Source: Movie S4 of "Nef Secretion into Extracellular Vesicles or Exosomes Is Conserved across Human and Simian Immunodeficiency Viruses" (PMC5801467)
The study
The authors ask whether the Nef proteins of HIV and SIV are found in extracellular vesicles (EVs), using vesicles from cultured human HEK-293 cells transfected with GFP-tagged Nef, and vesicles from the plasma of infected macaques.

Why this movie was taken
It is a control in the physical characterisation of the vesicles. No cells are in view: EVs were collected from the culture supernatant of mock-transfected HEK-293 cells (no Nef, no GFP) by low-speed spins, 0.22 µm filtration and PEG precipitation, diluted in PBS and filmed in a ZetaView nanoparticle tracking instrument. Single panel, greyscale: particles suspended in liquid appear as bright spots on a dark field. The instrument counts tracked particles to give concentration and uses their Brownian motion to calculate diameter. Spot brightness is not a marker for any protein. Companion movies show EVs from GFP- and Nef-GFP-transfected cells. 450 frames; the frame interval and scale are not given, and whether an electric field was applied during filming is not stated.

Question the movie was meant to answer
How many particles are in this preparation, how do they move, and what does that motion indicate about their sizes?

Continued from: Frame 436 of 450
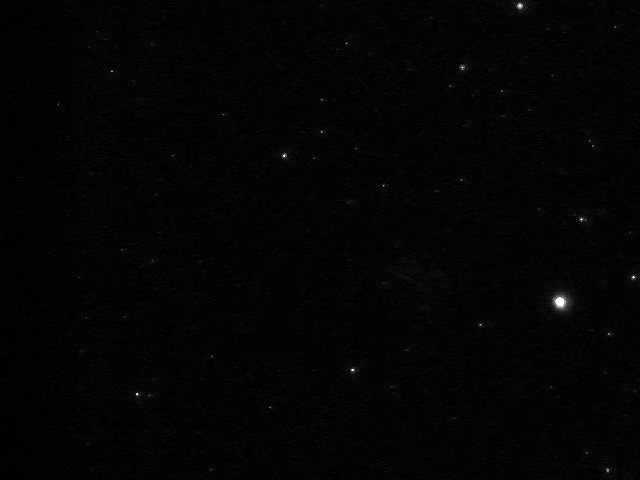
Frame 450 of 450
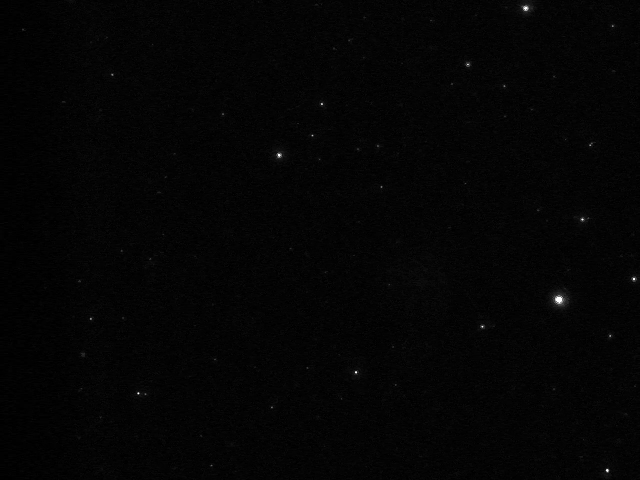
The particles end the movie still diffusing independently, with only a slight bias along the drift: the top-edge and ringed upper particles step one way sideways, the bright upper-left one goes back the other way, and several others barely move. The flickering particle stays almost in place; its saturated core shrinks by frame 441, recovers by 443 and is smaller again at the end, compatible with slight rotation or axial movement.

The two faint upper-right particles close into a barely resolved, elongated spot. Their separation has varied throughout, so a rigid link is excluded, but a flexible one is not, and a linked pair turned along the viewing axis would look like this too. The ringed upper particle nearly fades at 448, then returns sharper, probably by shifting in depth.

Overall, this mock preparation shows about two to four dozen conspicuous particles at a time, depending on the brightness cut, exchanging with fainter ones. Their diffusion rates spread about twice as widely as a single size would give over such short tracks, so sizes are mixed. The flickering particle diffuses at about a quarter of the typical rate and one at bottom right at about a tenth, so both are probably clumps several times the typical diameter. Absolute diameters need scale and timing, and motion cannot prove that the particles are vesicles.

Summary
HEK-293 cells shed vesicles into their medium, and PEG precipitation collects them, possibly with protein aggregates and lipoproteins. In PBS, water molecules jostle these particles, and smaller ones diffuse faster. Throughout the movie, neighbours take unrelated steps on a weak shared drift. Random steps hide it over short intervals (1–21, 166–180), but it keeps the same sideways direction in all five segments and across the pauses between them, somewhat weaker toward the bottom of the field. The flickering lower-right particle is carried along with it, so it is free, not tethered.

Particles brighten and fade almost in place, probably by diffusing through the detection depth, so the visible population turns over while the count stays about level. The flickering particle dims to a ringed spot and flares repeatedly, climbs from about frame 342, and from 361 scatters well over ten times the light of its preceding dim phase, still fluctuating from frame to frame. Most close pairs parted or merged without clear evidence of sticking. Jumps at 91, 181, 271 and 361, at the same frames in companion movies, show five joined 90-frame recordings. Each pause lasted about as long as 30 frames, judged by how far particles moved.

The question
Partly answered. About two dozen particles exceed a strict brightness cut at any time (17–31) and about four dozen a looser one (34–57); with the faintest, some 90 can be followed at once. That is a sample, not a concentration, because the observed volume and dilution are not given. The particles move by independent random walks on a weak drift (61–166, 213–257, 408–436). Within segments, drift-corrected diffusion rates spread about twice as widely as a single size would give for tracks of that length, so sizes are mixed. The flickering particle diffuses at about a quarter of the typical rate and a bottom-right one at about a tenth, implying roughly four and ten times the typical diameter if they are free spheres away from a wall. Absolute diameters need scale and frame interval. Motion cannot show that the particles are vesicles.

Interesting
1. The flickering particle changes its scattering greatly while hardly moving, sometimes more than twofold in one frame (166–180, 213–257, 397–398). With its slow diffusion, this suggests a large irregular clump that rotates, perhaps formed by PEG after filtration. Confidence is moderate, since axial movement could contribute, especially to the bright phase after 361. Electron microscopy, or filming vesicles isolated without PEG, would test this.

2. Brightness predicts mobility only weakly: brighter particles tend to diffuse more slowly, but a dim central particle and a much brighter upper-left one diffuse at about the same rate (271–328). Particles of similar size may differ in refractive index, as vesicles, lipoproteins and protein aggregates would. Confidence is low, because depth in the light sheet also sets brightness. Density-gradient separation, membrane dye, detergent treatment and cell-free medium put through the same PEG step would separate these possibilities.

3. Two faint upper-right particles stayed within two or three spot widths of each other from about frame 284 to the end, across a pause, while their orientation swung and their separation varied. Other close pairs away from the edges spread apart or merged. They may be vesicles joined by a flexible link, but chance is not excluded, since an independent pair could stay this close now and then. Longer tracking at several dilutions would help, since chance pairs should become rarer on dilution; cryo-electron microscopy could show contacts.

